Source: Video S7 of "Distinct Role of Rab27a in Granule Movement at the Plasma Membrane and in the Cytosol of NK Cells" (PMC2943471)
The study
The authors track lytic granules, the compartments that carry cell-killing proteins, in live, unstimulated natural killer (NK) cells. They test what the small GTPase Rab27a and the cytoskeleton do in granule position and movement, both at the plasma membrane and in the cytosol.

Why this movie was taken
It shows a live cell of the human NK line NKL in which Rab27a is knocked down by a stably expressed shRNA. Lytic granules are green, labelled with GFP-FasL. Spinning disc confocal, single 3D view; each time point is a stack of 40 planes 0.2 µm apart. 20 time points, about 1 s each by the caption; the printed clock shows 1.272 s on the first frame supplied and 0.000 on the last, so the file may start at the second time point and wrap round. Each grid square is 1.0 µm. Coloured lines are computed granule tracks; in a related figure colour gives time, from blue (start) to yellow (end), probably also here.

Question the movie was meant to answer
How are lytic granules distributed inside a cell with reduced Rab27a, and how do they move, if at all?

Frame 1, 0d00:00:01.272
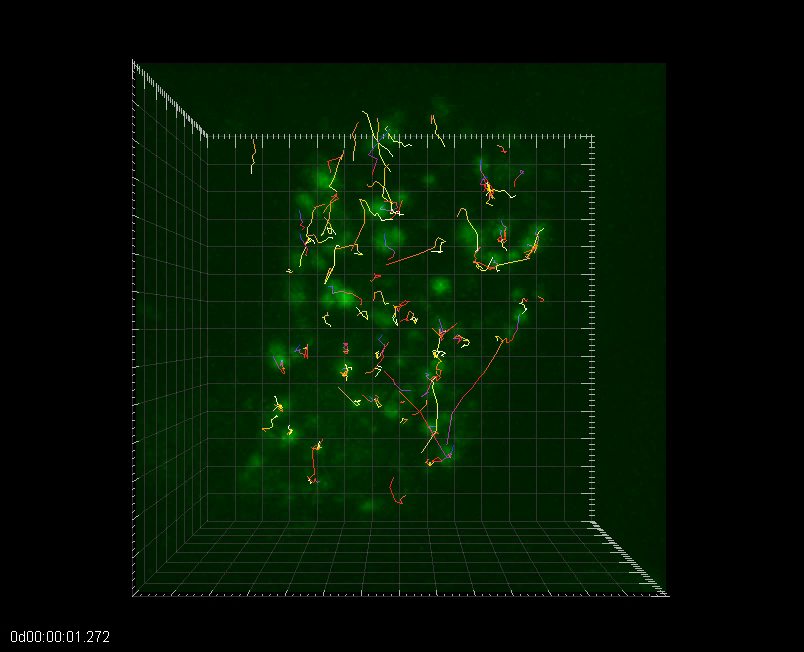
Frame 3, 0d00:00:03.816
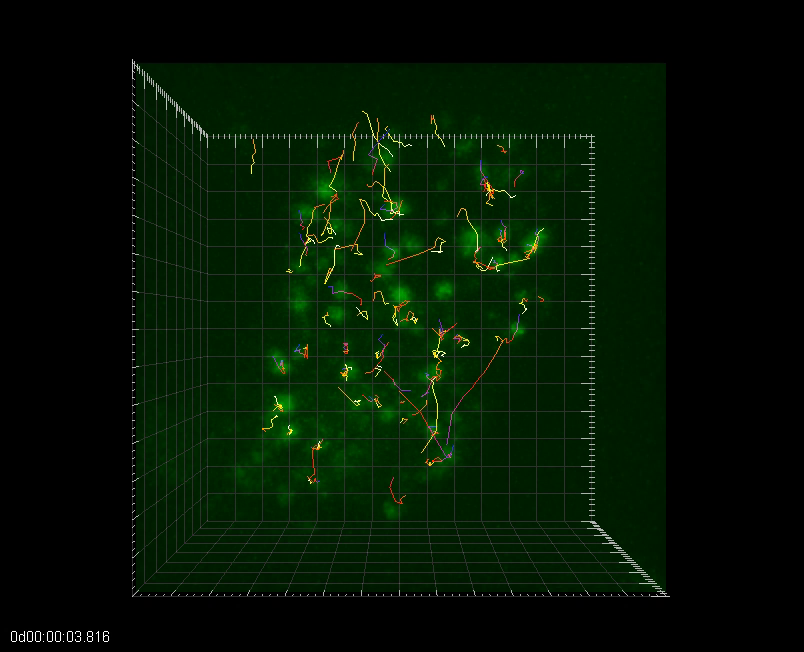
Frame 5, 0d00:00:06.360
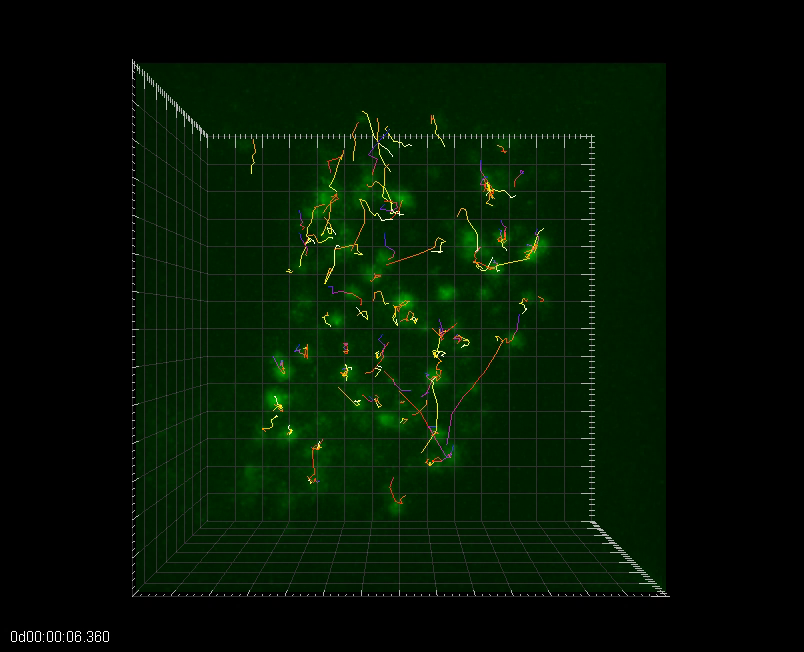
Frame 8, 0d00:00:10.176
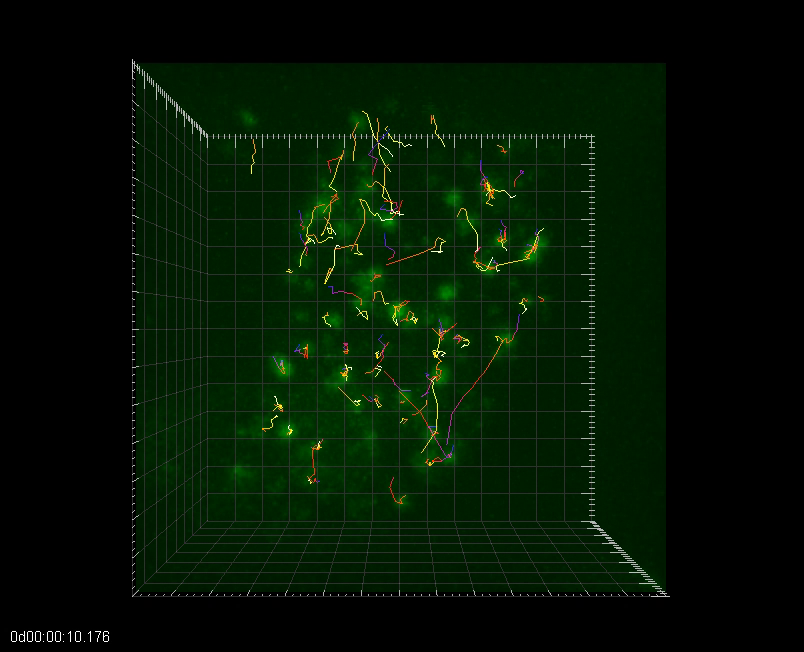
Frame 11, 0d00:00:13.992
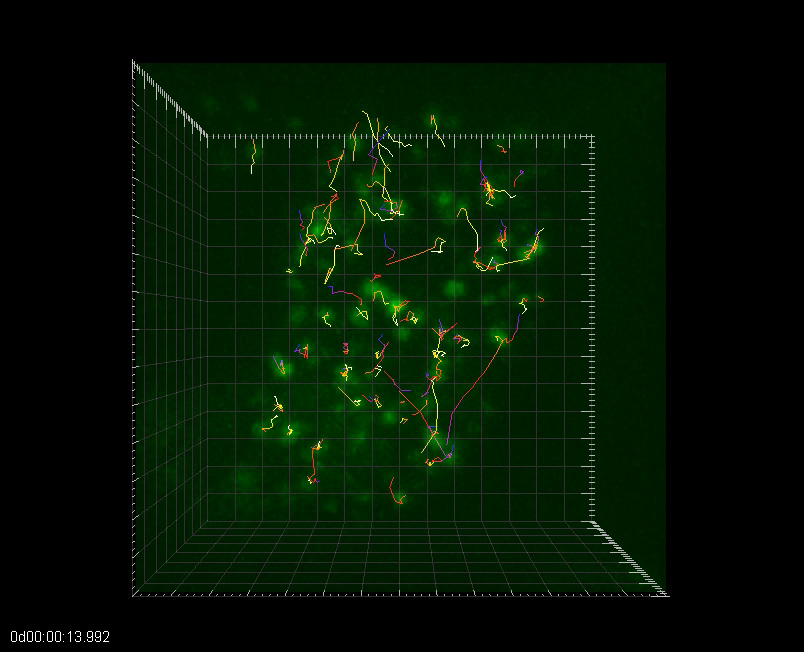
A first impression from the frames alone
Slow coherent inward movement of granules confined to one end of the cell. Seen: granules at this end move the same way at about 0.1-0.2 µm/s, roughly 2 µm on average, while the other half has no matching net shift. At least one granule there runs faster than its neighbours. Inference: a bulk carrier (actin flow, sliding microtubules or end retraction) acts beneath individual motor transport. A background about granule motors does not predict this. A rolling or tilting cell could imitate it, because near and far surfaces shift differently in projection.

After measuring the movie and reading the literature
Granules at one cell end shift inward together
In the one Rab27a-knockdown killer-cell-line cell filmed in 3D, granules in one end shift inward together at roughly 0.05 to 0.13 micrometres per second while the other half stays nearly still; what drives it is untested, and rolling or shape change of that end is the likeliest reason.

What cannot be settled comes first. Separating a moving cell end from a carrier inside it needs 3D vectors, a membrane outline and cytoskeletal labels. None exists for this single perspective view, and my attempt to outline the cell failed. The cause is untested.

What is seen, in 1 of 1 knockdown cell: granules in the upper half shift inward while the lower half does not. By tracking, 89% of 53 upper tracks move inward at 0.050 ± 0.007 µm/s, against 51% of 73 lower tracks at 0.005; none of 10,000 shuffles matched the difference. As a block, the upper third moves at 0.072, 0.043 and 0.086 µm/s in successive thirds of the movie. Image correlation gives 0.13 µm/s near the tip, fading to zero by mid-cell. Tracks do not confirm a gradient within the end: they average about 0.05 µm/s in every upper band, and in the topmost only 6 of 10 go inward. The shift is strong at upper left and weak at upper right, and neighbour coherence is marginal. Mean track displacement is 0.56 µm; two granules reach about 2.5 µm, so "2 µm on average" is an extrapolation.

Drift is unlikely: half the cell stays still, and the Nocod cell shows drift as a uniform 0.012 µm/s. Perspective alone is unlikely, since Fig. 3, a plain projection of what appears to be this cell, also shows inward tracks. A simple tilt should pull in the top limit, yet granules keep appearing there. One clear trace starts flat at the tip, speeds up, then slows, and Fig. S3 shows late tracks skewed in depth. I infer rolling or shape change of that end, at 0.55; few granules move outward, which counts against simple rolling.

The untreated cell also has an end shifting inward, 0.075 µm/s overall, but it reverses in the last third. So Rab27a loss does not seem required. One LatB and one Nocod cell lack it, too few to name a driver.

The paper plots these tracks in Figs 3 and S3 without regional comment, and I found no motion correction in its Methods. Shared motion could raise straightness; whether it affects the pooled knockdown difference is unknown. The nearest paper opened, on NK actin retrograde flow at 0.15 µm/s, concerns activated contacts. What remains new is a regional granule shift in a resting cell, which cell motion may well explain. Interest is modest.

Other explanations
(a) Internal carrier (actin flow or sliding microtubules) inside a still cell end, 0.22. For: tip speed is close to NK actin retrograde flow, 0.15 µm/s at an activating contact; absent in 1 LatB and 1 Nocod cell. Against: no cytoskeletal label; that flow is at the contact, these granules are spread in depth; one cell per drug.
(b) Rigid tilt about a mid-cell hinge, 0.10. For: correlation speed rises toward the tip. Against: the top limit does not move in. Flat fits explain little of track variance (2D rigid 14%, affine 23%), but individual motion dominates those numbers and they do not test a 3D tilt.
(c) Coincident separate motor runs toward a centre, 0.10. For: weak neighbour coherence, loss in Nocod, no track gradient within the end. Against: 89% in one direction, persistence through all three thirds.
(d) Stage or focus drift, or perspective, 0.03. Against: lower half at 0.00 to -0.01 µm/s; the Nocod cell shows drift as uniform 0.012 µm/s; inward tracks are visible in Fig. 3, a plain z projection.

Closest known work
Nearest opened: PMC9367451 (passages read): actin retrograde flow in YTS NK cells on anti-CD28, 0.15 µm/s, 0.017 with Y-27, 0.04 without WASp. Same: NK line, inward, similar speed. Differs: activated contact, F-actin rather than granules, single plane. Left as new: a regional inward shift of granules in a resting NK-line cell, cause unknown.
PMC8966475 (passages read): granule and actin dynamics at the contact of activated CTLs; the passages read did not report regional granule streaming.
PMC2943471 (opened): source paper; tracks plotted, not analysed by region.
PMC7759381 and PMC8896832 (search abstracts only): bulk co-movement of organelles and cytoskeleton in frog egg cytoplasm, and bulk microtubule movement by cortical dynein in fly ovary; very different cells.

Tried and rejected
Cell outline from diffuse green haze: failed, background too flat, so end retraction was not measured. Track-neighbour coherence: only just above its shuffle limit. Lag-5 correlation in the topmost strip lost its peak. Density pile-up: none clear in band profiles. True 3D velocities: not recoverable. Earlier wording that several kymograph traces start flat was cut to the one clear trace. The claim that tracks confirm a gradient within the end was dropped. Searches for collective granule or organelle motion in resting lymphocytes found no match, in titles and abstracts of open papers only.

